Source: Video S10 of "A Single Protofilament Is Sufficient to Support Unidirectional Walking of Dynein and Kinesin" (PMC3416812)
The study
The authors ask how many microtubule protofilaments a two-headed motor needs as a track. They compare motors on ordinary microtubules (MTs) and on zinc-sheets, flat tubulin polymers whose neighbouring protofilaments alternate in orientation, so that motor binding sites are expected to be exposed on only one protofilament at one edge.

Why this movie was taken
It is the kinesin part of the single-molecule assay, done in vitro with purified proteins and 1 mM ATP at 23–25°C under TIRF microscopy. Red: Cy5-labelled polymers (porcine brain tubulin) held on the glass by antibody, shown as a Cy5 image under the recording. Green: recombinant rat kinesin dimers fused to GFP (RK430-GFP). Three panels: MT (left), MT fixed with glutaraldehyde, GA (middle), and zinc-sheet, labelled Zn-sheet and also GA-fixed according to the caption (right). Exposure 140 ms; playback sped up 6-fold; no clock is printed. Scale bar 2 µm.

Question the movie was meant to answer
How do single kinesin molecules behave on each of the three kinds of polymer?

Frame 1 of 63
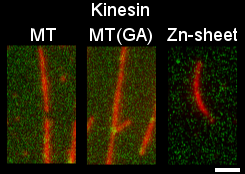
Kinesin-1 is a two-headed motor that, on ordinary microtubules, walks toward the plus end. Its heads alternate, each step covers about 8 nm (one tubulin dimer) and costs one ATP, and other work shows that it usually follows a single protofilament for about a micrometre before letting go. A microtubule offers many parallel protofilaments, whereas a zinc-sheet should offer usable binding sites on only one, at one edge. If the dimer can walk there, its two heads need no neighbouring protofilament. The glutaraldehyde-fixed microtubule tests whether crosslinking itself impairs the track.

In this frame the tracks are in place: long, nearly straight microtubules in the first two panels, one with a short polymer meeting or crossing it, and a curved zinc-sheet roughly 5 µm long. Because the Cy5 image lies under the recording, it marks where the tracks are but may not report changes in them. Kinesin-GFP is sparse, with weak signal overlapping parts of the microtubules, including that junction and the end of a neighbouring fixed microtubule. No motor is clearly bound to the sheet; the distinct GFP spot near its upper end lies off it, probably a molecule stuck to glass. One frame cannot separate walking motors from stationary ones or noise, so movement remains to be shown.

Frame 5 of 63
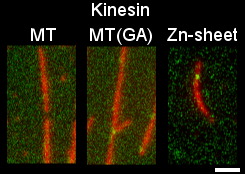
A kinesin dimer has probably just landed on the zinc-sheet from solution. A compact GFP spot has appeared directly on the polymer, about 1.2 µm from its upper end. It is faint two frames before this one and distinct from the next frame on. Its brightness, far above the background grain, is what argues against noise; neighbouring frames share part of their signal, so persistence over two frames would not be enough. Binding suggests that at least one head has found an exposed tubulin site, presumably on the edge protofilament, though TIRF cannot resolve which one. The spot has shifted too little to show walking yet, so the motor could equally be held in place.

The GFP spot beside the sheet dims slightly but is still there, as expected for a motor stuck to glass.

On the fixed microtubules, the GFP signals at the junction and near the neighbouring polymer's lower end stay in place, so these are probably stalled or nonspecifically bound motors, or end-associated ones. No clear run appears on either microtubule type yet.

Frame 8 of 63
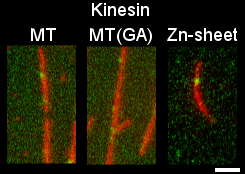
The kinesin on the zinc-sheet now appears to be walking. Its GFP spot has shifted in the same direction in each successive frame, covering about 0.3 µm along the polymer toward the far, lower end. That is roughly 40 steps of 8 nm. If each frame is one 140 ms exposure, the speed is about 0.7–0.8 µm/s, close to kinesin's usual pace on microtubules. A steady one-way shift argues against a stuck motor and favours ATP-driven stepping over diffusion, though the run is still short. If only one edge protofilament is accessible, both heads are probably alternating along that single row.

On the unfixed microtubule, a kinesin has probably landed on the upper part; its spot has strengthened but barely moved so far. On the fixed microtubule, a faint GFP signal near the top stays in place. The GFP at the neighbouring fixed polymer's end has faded, by release or bleaching, so that binding was not permanent or the fluorophore has died.

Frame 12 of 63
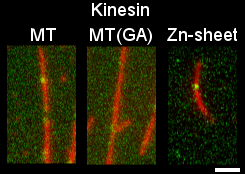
The kinesin on the zinc-sheet keeps walking, which makes ATP-driven stepping along the sheet much more convincing. Its GFP spot stays compact and moves another 0.45 µm toward the lower end, advancing in every frame without reversing. That is about 55 further 8-nm steps at roughly 0.8 µm/s, if each frame is one 140 ms exposure, and the run since landing is now about 0.85 µm. Diffusion would be expected to show back-and-forth movement. If only one edge protofilament is accessible, its tubulin row appears sufficient for both heads.

The kinesin on the unfixed microtubule, which had barely moved before, is now also walking: its spot advances about 0.4 µm one way, or 0.7 µm/s. The two motors' similar pace suggests that the sheet does not greatly slow stepping, though one molecule each is only an example. Each is presumably heading for its track's plus end, but polarity is unmarked.

On the fixed microtubule, the faint GFP near the top has begun to move, shifting about 0.3 µm along the polymer toward the junction. A second faint signal just below the junction shifts about 0.3 µm the same way. Both could be kinesins starting to walk on crosslinked tubulin, but they are too dim for one interval to settle it. The junction signal dims in place.

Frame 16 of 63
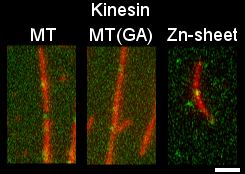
The kinesin on the zinc-sheet is now well into a processive run, following the polymer around its bend toward the lower end. Its GFP spot moves steadily by another 0.5 µm, about 60 steps of 8 nm, or 0.9 µm/s if each frame is one 140 ms exposure. The run since landing is now about 1.4 µm, already longer than the 0.63 µm mean reported for a closely related rat kinesin-GFP on microtubules (PMC3411631). Staying attached this long means one head nearly always holds on while the other finds the next site, probably along the same edge row.

The kinesin on the unfixed microtubule also keeps walking, another 0.3–0.35 µm at about 0.6 µm/s. Its signal is weaker, perhaps because one of the dimer's two GFPs bleached, though noise could explain it.

On the fixed microtubule, the upper GFP signal advances another 0.4 µm toward the junction, about 0.7 µm/s and in the same direction as before. Two successive shifts the same way make walking on crosslinked tubulin likely. The junction signal, now faint, keeps its place.

A new GFP spot nearly 1 µm beside the sheet is probably motor stuck to glass. Signal at the sheet's lower end may be another binding event.

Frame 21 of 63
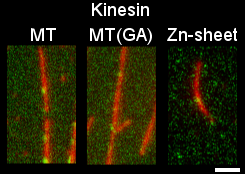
The kinesin on the zinc-sheet is still stepping the same way without visible pauses. Its GFP spot advances another 0.55–0.6 µm past the bend, about 70 steps at roughly 0.8 µm/s if each frame is one exposure, making the run about 1.95 µm. Such endurance suggests that the accessible row is continuous here and that the heads remain coordinated. The spot has become fainter, perhaps through bleaching or noise, but has not been lost. GFP at the sheet's lower tip brightens nearly to the walker's level, then weakens without a run: probably a second kinesin that bound there for about a second.

The tracked motor on the unfixed microtubule covers about 0.5 µm at a similar pace. Its signal has recovered, so my earlier suggestion that one GFP bleached now looks unlikely. Farther down, at least one more kinesin is walking the same way at about 1 µm/s, so motors sharing a track need not share a speed.

On the fixed microtubule, the upper kinesin advances another 0.35–0.4 µm, about 0.5 µm/s. Movement one way over three intervals establishes walking on crosslinked tubulin, while the junction signal stays put. On the neighbouring fixed polymer, new GFP at the lower end is shifting inward along it.

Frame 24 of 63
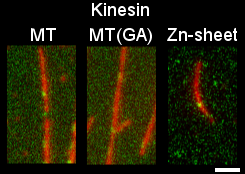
The kinesin on the zinc-sheet is still walking toward the lower end, now along the straighter stretch below the bend. Its GFP spot advances about 0.4 µm, roughly 50 steps, taking the run to about 2.3 µm. Most of that comes early, with little shift in the last frame, but one small step within localisation error is not a pause. The spot is bright and compact again, so its recent dimming was probably noise rather than bleaching. A run this long suggests the edge row, if it is the only one accessible, has few disruptive defects.

The tracked motor on the unfixed microtubule also continues, about 0.3 µm or 0.65 µm/s. The faster kinesin ahead of it covers about 0.5 µm. The bright GFP at this track's lower cropped edge fades, perhaps as a walker leaves view.

On the fixed microtubule, the upper kinesin advances another 0.2 µm, about 0.5 µm/s, so it keeps walking. The junction GFP stays in place. On the neighbouring fixed polymer, the GFP that entered at the lower end moves about 0.25 µm farther inward. It walks opposite to the motor on the main polymer, so the two tracks probably lie with opposite polarity.

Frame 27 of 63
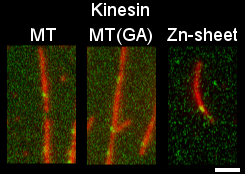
The kinesin on the zinc-sheet keeps stepping, so its slight shift at the end of the last interval was not a stop. Its GFP spot moves another 0.35 µm toward the lower end, about 45 steps at 0.8–0.9 µm/s, bringing the run to about 2.7 µm. Weak GFP near the sheet's end, about 1 µm ahead, stays in place; if it is a bound motor, it may be an obstacle on the same row.

The tracked kinesin on the unfixed microtubule has nearly stopped, shifting less than 0.1 µm in about 0.4 s. It is probably pausing, perhaps at a lattice defect or while caught on the surface, but it remains attached. The faster kinesin ahead keeps about 1 µm/s, so the pause belongs to this motor or its site, not to the whole track.

On the fixed microtubule, the upper kinesin advances another 0.2 µm. The junction GFP stays in place and so does not behave like a walker. On the neighbouring fixed polymer, the motor that walked in from the lower end slows to a near stop about 0.7 µm inside it. Crosslinked tubulin therefore supports walking, while some motors on it are held.

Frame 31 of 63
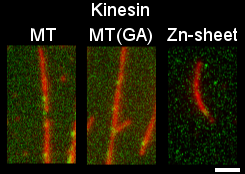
The kinesin on the zinc-sheet remains processive, advancing another 0.4–0.45 µm, about 55 steps at nearly 0.8 µm/s, for a run of about 3.1 µm. It is now about 1 µm from the sheet's lower end. Its GFP has become weaker and more spread out in the last two frames; bleaching of one fluorophore is possible, but similar dimming reversed before. The weak GFP ahead has disappeared, so it is no longer a candidate obstacle, and the motor never reached it.

On the unfixed microtubule, the tracked kinesin has resumed walking, covering about 0.3 µm at 0.5 µm/s. Its near-stop was therefore a temporary pause, with the motor still able to step. GFP newly visible about 1 µm ahead may be another motor landing, while the faster kinesin farther down keeps about 1 µm/s.

On the fixed microtubule, the upper kinesin advances another 0.25 µm at 0.4–0.5 µm/s, close to the tracked motor's pace on the unfixed one. The junction GFP brightens in place, and the motor inside the neighbouring polymer's end also stays put.

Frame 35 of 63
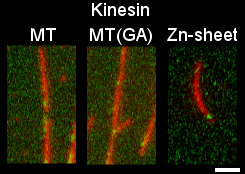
The kinesin on the zinc-sheet is still walking and is now about 0.6 µm from the lower end. It covers another 0.4 µm in steady one-way steps, about 50 steps at roughly 0.75 µm/s, for a run of about 3.5 µm. Its GFP is compact and bright again, so the recent dimming was not permanent bleaching. A GFP spot on the glass about 1 µm beside the sheet stays fixed, so stage drift cannot explain the motor's advance.

Weak GFP now overlies the sheet near its upper end, possibly a second motor binding, but this is within what noise produces.

On the unfixed microtubule, the tracked kinesin advances about 0.35 µm, holding its pace after the pause. The GFP ahead lies where Cy5 is weak and appears to move on through that stretch, at perhaps 1 µm/s. If it is a walker, usable tubulin is present there but poorly labelled.

On the fixed microtubule, the upper kinesin has paused: it shifts only about 0.1 µm, nearly all of it before the last two frames, yet stays bound. The motor on the unfixed microtubule paused too, so crosslinking need not be the cause. The junction GFP and the motor inside the neighbouring polymer's end remain in place.

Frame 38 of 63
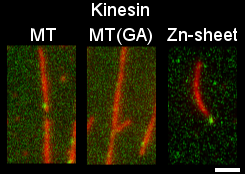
The kinesin on the zinc-sheet has entered the last, thin stretch of its track. Its GFP spot advances another 0.35 µm, about 45 steps at 0.8–0.9 µm/s, and now overlies the Cy5-poor tip, giving a run of about 3.9 µm. It has walked nearly all the sheet beyond its landing site without visibly reversing, so the accessible row was probably continuous this far. The spot is bright and has not slowed or detached. Once no tubulin lies ahead for the leading head, the motor should either let go or wait there on its bound head or heads.

The weak GFP near the sheet's upper end is gone, so a second motor, if it was one, bound only briefly.

On the unfixed microtubule, the tracked kinesin advances about 0.2 µm, more slowly, and is nearing the Cy5-poor stretch; the GFP ahead has moved on beyond it and fades.

On the fixed microtubule, the upper kinesin dims but shifts about 0.2 µm toward the junction, as if its pause is ending. The junction GFP fades. The motor on the neighbouring polymer stays where it stopped, about 0.7 µm inside the end, so it is one long-held molecule or a site that keeps one, not fresh binding at the end itself.

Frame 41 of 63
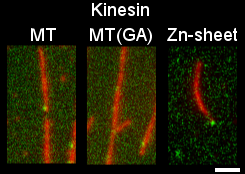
The kinesin on the zinc-sheet is running out of track. It slows as it reaches the tip, with GFP advances of about 0.1, 0.1 and less than 0.1 µm in successive frames. The last shift is close to localisation error, so the motor may now be held at the end, though one frame cannot establish that. It covered about 0.25 µm along the thin, Cy5-poor tip, for a run of about 4.1 µm. The spot remains bright, so no detachment is visible.

The tracked kinesin on the unfixed microtubule advances about 0.2 µm (0.5 µm/s), nearing the Cy5-poor gap. It may be meeting lattice disruption, but it also paused earlier. On the neighbouring unfixed microtubule, another kinesin walks about 0.35 µm downward at 0.8 µm/s.

On the fixed microtubule, the upper kinesin is walking again after its pause, about 0.3 µm at 0.75 µm/s. Like the motor on the unfixed track, it could hold on through a pause and then resume, so crosslinking does not keep the heads from restarting. GFP inside the neighbouring polymer's end stays put, consistent with a bound, non-walking motor. The junction GFP returns in the same place.

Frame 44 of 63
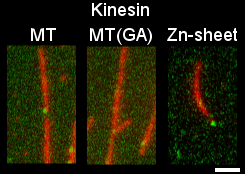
The kinesin on the zinc-sheet has stopped walking and stays bound at the tip. Its bright GFP spot shifts by only about 0.05 µm in roughly 0.4 s, within localisation error, whereas its earlier pace would have carried it about 0.3 µm. The most likely reason is that the leading head has no next tubulin site, so the motor waits with one or both heads bound. Waiting is not expected of kinesin-1, for which a modelling paper knew of no reported end retention (PMC6139881), so a lattice defect or sticking to the glass could also hold it. Weak GFP persists for two frames below the sheet's bend, nearly 2 µm behind, possibly from a second motor landing.

The tracked kinesin on the unfixed microtubule advances another 0.2–0.25 µm, about 0.5 µm/s, to the edge of the Cy5-poor gap. The walker on the neighbouring microtubule advances about 0.3 µm.

On the fixed microtubule, the upper kinesin dims but advances another 0.2–0.25 µm, now well past its pause site. Near the bottom of view, a second, fainter walker that has been moving away from the junction approaches the cropped edge. GFP inside the neighbouring polymer's end stays put.

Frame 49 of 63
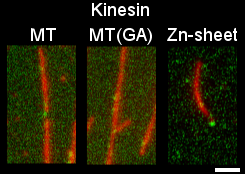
The kinesin on the zinc-sheet remains parked at the tip. Its bright GFP stays within about 0.05 µm over roughly 0.7 s, so the stall has lasted about 1 s, and a walking motor would have gone over 0.5 µm in this interval. Release therefore does not immediately follow loss of forward track: probably at least one head stays tightly bound while the other finds no site, though adhesion to glass remains possible. The weak GFP below the bend brightens, so it is probably a bound motor. It holds its place, then shifts 0.1–0.15 µm toward the tip, too little to call walking.

The tracked kinesin on the unfixed microtubule nearly stops at the edge of the Cy5-poor gap for about 0.4 s, then enters it, advancing 0.2 µm in all at about 0.3 µm/s. Tubulin is therefore probably present there but poorly labelled. The walker on the neighbouring microtubule advances about 0.4 µm.

On the fixed microtubule, the upper kinesin covers another 0.45–0.5 µm at 0.65–0.7 µm/s, a pace matching the unfixed track. Between it and the junction, a fainter GFP spot stays put, as does the junction signal. Walking and held motors thus share one crosslinked polymer.

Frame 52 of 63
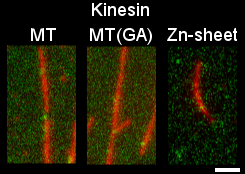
The kinesin on the zinc-sheet has most likely let go after waiting at the tip for roughly 1.3 s. Its GFP is still distinct one frame into this interval, leaves only a faint trace in the next, and is gone in the last. Neighbouring frames share signal, so a sudden release would look this gradual. The dimer carries two GFPs, and their near-simultaneous bleaching would be a coincidence, so release is favoured, although bleaching cannot be excluded. The motor probably waited until its last bound head reached a weak-binding nucleotide state with no forward site available for its partner. The weak GFP below the bend was already there, so it is not this motor stepping back. It has itself moved 0.2 µm toward the tip, about 0.35 µm since it was first clear, so it may be a second, slower kinesin walking the same way.

On the unfixed microtubule, the tracked kinesin advances another 0.25 µm through the Cy5-poor gap, strengthening the case for tubulin there. The neighbouring walker covers 0.35–0.4 µm, nearing the edge of view.

On the fixed microtubule, the upper kinesin advances nearly 0.3 µm at 0.65 µm/s. GFP inside the neighbour's end brightens in place.

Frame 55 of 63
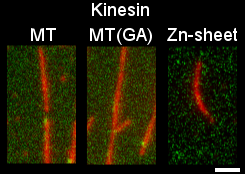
The zinc-sheet has probably lost its second, weaker kinesin. The GFP below the bend remained for one more frame at the place it had moved to, then faded into the background. Over roughly 1.5 s it had gone only about 0.35 µm toward the tip, less than half the first motor's pace, before it released or bleached. One short, dim track cannot separate slow or interrupted stepping from slippage. No GFP returns at the tip. That fits release of the long-running motor rather than a brief dark state, though it cannot exclude bleaching.

On the unfixed microtubule, the tracked kinesin advances about 0.3 µm at 0.7 µm/s, regaining its earlier pace, and reaches the Cy5-rich polymer beyond the gap. Crossing without loss argues strongly that the tubulin there is continuous but poorly labelled. The walker on the neighbouring microtubule is now at the cropped edge.

On the fixed microtubule, the upper kinesin advances about 0.2 µm and is dimmer, now close behind the stationary GFP above the junction. If that is a held motor on the same row, it could block the way. The bright GFP inside the neighbour's end stays put, consistent with a bound motor that is not stepping.

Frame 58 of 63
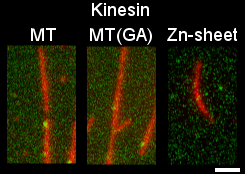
The zinc-sheet stays free of any clearly bound kinesin, and no GFP returns at its tip. Release of the long-running motor therefore remains the best reading, although permanent bleaching would look the same. A bright GFP spot appears in the last frame nearly 2 µm to the side of the sheet, probably a motor touching the glass. One frame cannot show whether it will stay, and it is too far away to count as binding to the track.

On the unfixed microtubule, the tracked kinesin moves another 0.3 µm onto the Cy5-rich stretch at about 0.7 µm/s, still bound after crossing the gap. Its GFP becomes brighter and more compact, so the dimming in the gap was not permanent bleaching. The neighbouring walker is now leaving view.

On the fixed microtubule, the upper kinesin advances another 0.2–0.25 µm and now merges with the stationary GFP above the junction, so the two can no longer be told apart. Its walk along the crosslinked polymer adds up to about 3.75 µm in 7 s. The kinesin inside the neighbour's end dims but stays put.

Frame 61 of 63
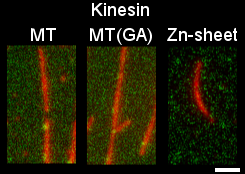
The zinc-sheet still holds no clearly bound kinesin, and its tip stays empty, so the long run has not resumed. The GFP spot on the glass beside the sheet persists without moving, then nearly disappears. It was probably a briefly adsorbed motor that released or bleached.

On the unfixed microtubule, the tracked kinesin keeps walking beyond the Cy5-poor gap, but slowly: about 0.2 µm in 0.4 s, or 0.5 µm/s. The neighbouring walker has largely left the cropped view.

On the fixed microtubule, GFP strengthens again at the junction in the last two frames, in the same place as before. Repeated binding or fluctuation of a held motor would both fit, perhaps at an exposed polymer end. The signal above it shifts about 0.25 µm downward, as it would if the walker is passing the stationary motor's place, but dim, overlapping signals cannot show which molecule moved. The motor inside the neighbouring polymer's end stays put.

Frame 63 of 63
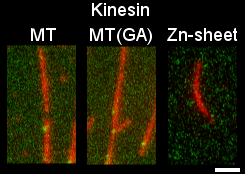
The kinesin on the unfixed microtubule is still attached and walking as the recording ends. It advances about 0.1 µm in roughly 0.3 s, bringing its run to about 4.4 µm with one clear pause and a second near-stop at the Cy5-poor gap. The zinc-sheet motor covered about 4.1 µm at 0.8 µm/s before stopping at the tip. No new motor is clearly bound to the sheet now.

These molecules support the idea that kinesin needs no neighbouring protofilament, if the sheet exposes only one row. They cannot give average speeds or run lengths, or show which row was used.

On the fixed microtubule, GFP lies at the junction and just above it, where the long-running kinesin merged with a stationary signal. That kinesin walked about 3.75 µm at roughly 0.5 µm/s, one way and with one pause, so crosslinking does not stop kinesin walking, though motors held near the junction and inside the neighbour's end show that not every bound one steps. A spot near the main polymer's lower end could be another walker nearing the edge of view, or noise.

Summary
Kinesin-GFP dimers bind tubulin and use ATP to step processively, alternating heads. Times assume 140 ms per frame, with frame 1 at zero. On the zinc-sheet, one kinesin landed at about 0.4 s and walked one way around the bend at roughly 0.8 µm/s. It slowed at the tip near 5.5 s after about 4.1 µm, stayed there for roughly 1.3 s, and disappeared near 7 s, probably by release, though bleaching is possible. A second, weaker motor below the bend crept about 0.35 µm toward the tip in 1.5 s. On the unfixed microtubule, one kinesin landed at about 0.7 s, nearly stopped around 3.5 s, then continued through a Cy5-poor gap (about 6–7.5 s). It was still bound at 8.7 s after about 4.4 µm, averaging 0.55 µm/s, while others on the same track walked at about 1 µm/s. On the fixed microtubule, a dimmer kinesin walked about 3.75 µm toward and nearly up to the junction at 0.5 µm/s, pausing near 4.3–5 s. A second walked away below the junction more slowly. Other motors stayed put at the junction, just above it, and inside a neighbouring polymer's end, the last after walking in about 0.7 µm.

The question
Single kinesins walked processively and in one direction on all three polymers: the sheet (frames 4–41), the unfixed microtubule (frames 6–63) and the fixed microtubule (about frames 8–58). The sheet motor moved as fast as or faster than the tracked motors on microtubules, and near the 1.09 µm/s reported for a closely related rat kinesin-GFP (PMC3411631). The sheet therefore supports normal-looking stepping. If only one protofilament is accessible, a kinesin dimer needs just that row, but the movie cannot show which row it used. Crosslinking does not prevent walking; in the study's gliding movie, a fixed microtubule is likewise carried across a kinesin-coated surface while others stay still. A few motors per track give no average speeds, run lengths or binding rates, so a modest effect of fixation remains possible. Runs near 4 µm far exceed the 0.63 µm mean in that other work, so these examples may have been chosen for length.

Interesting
1. The sheet motor waited about 1.3 s at the tip (frames 41–51), and an earlier GFP spot bound at the same place for about 1 s (frames 15–22). Without a forward site, release may be slow, although a modelling paper knew of no end retention reported for kinesin-1 (PMC6139881). I am confident of the stop, less so of its cause, since glass adhesion could hold it. Many tip dwell times at different ATP concentrations and lower laser power would separate release from sticking and bleaching.

2. The unfixed-microtubule motor paused (frames 24–27), nearly stopped at a Cy5-poor gap, and crossed it (frames 45–55). The gap probably contains poorly labelled tubulin. Damaged lattice might slow stepping, but in other work single kinesins did not pause preferentially where microtubules had annealed (PMC5347089). I am fairly sure of the crossing, unsure of the cause. Label-free imaging of the gap, and tracking several motors over it, would test this.

3. On fixed polymers, walkers and held motors occur together, and one walked in from a polymer end before stopping. Crosslinked sites may trap some motors without blocking others, or glass adhesion may. I am sure that both kinds occur, unsure of the cause. Comparing kymographs and dwell maps with and without fixation, and a kinesin mutant that binds but cannot step, could distinguish these.

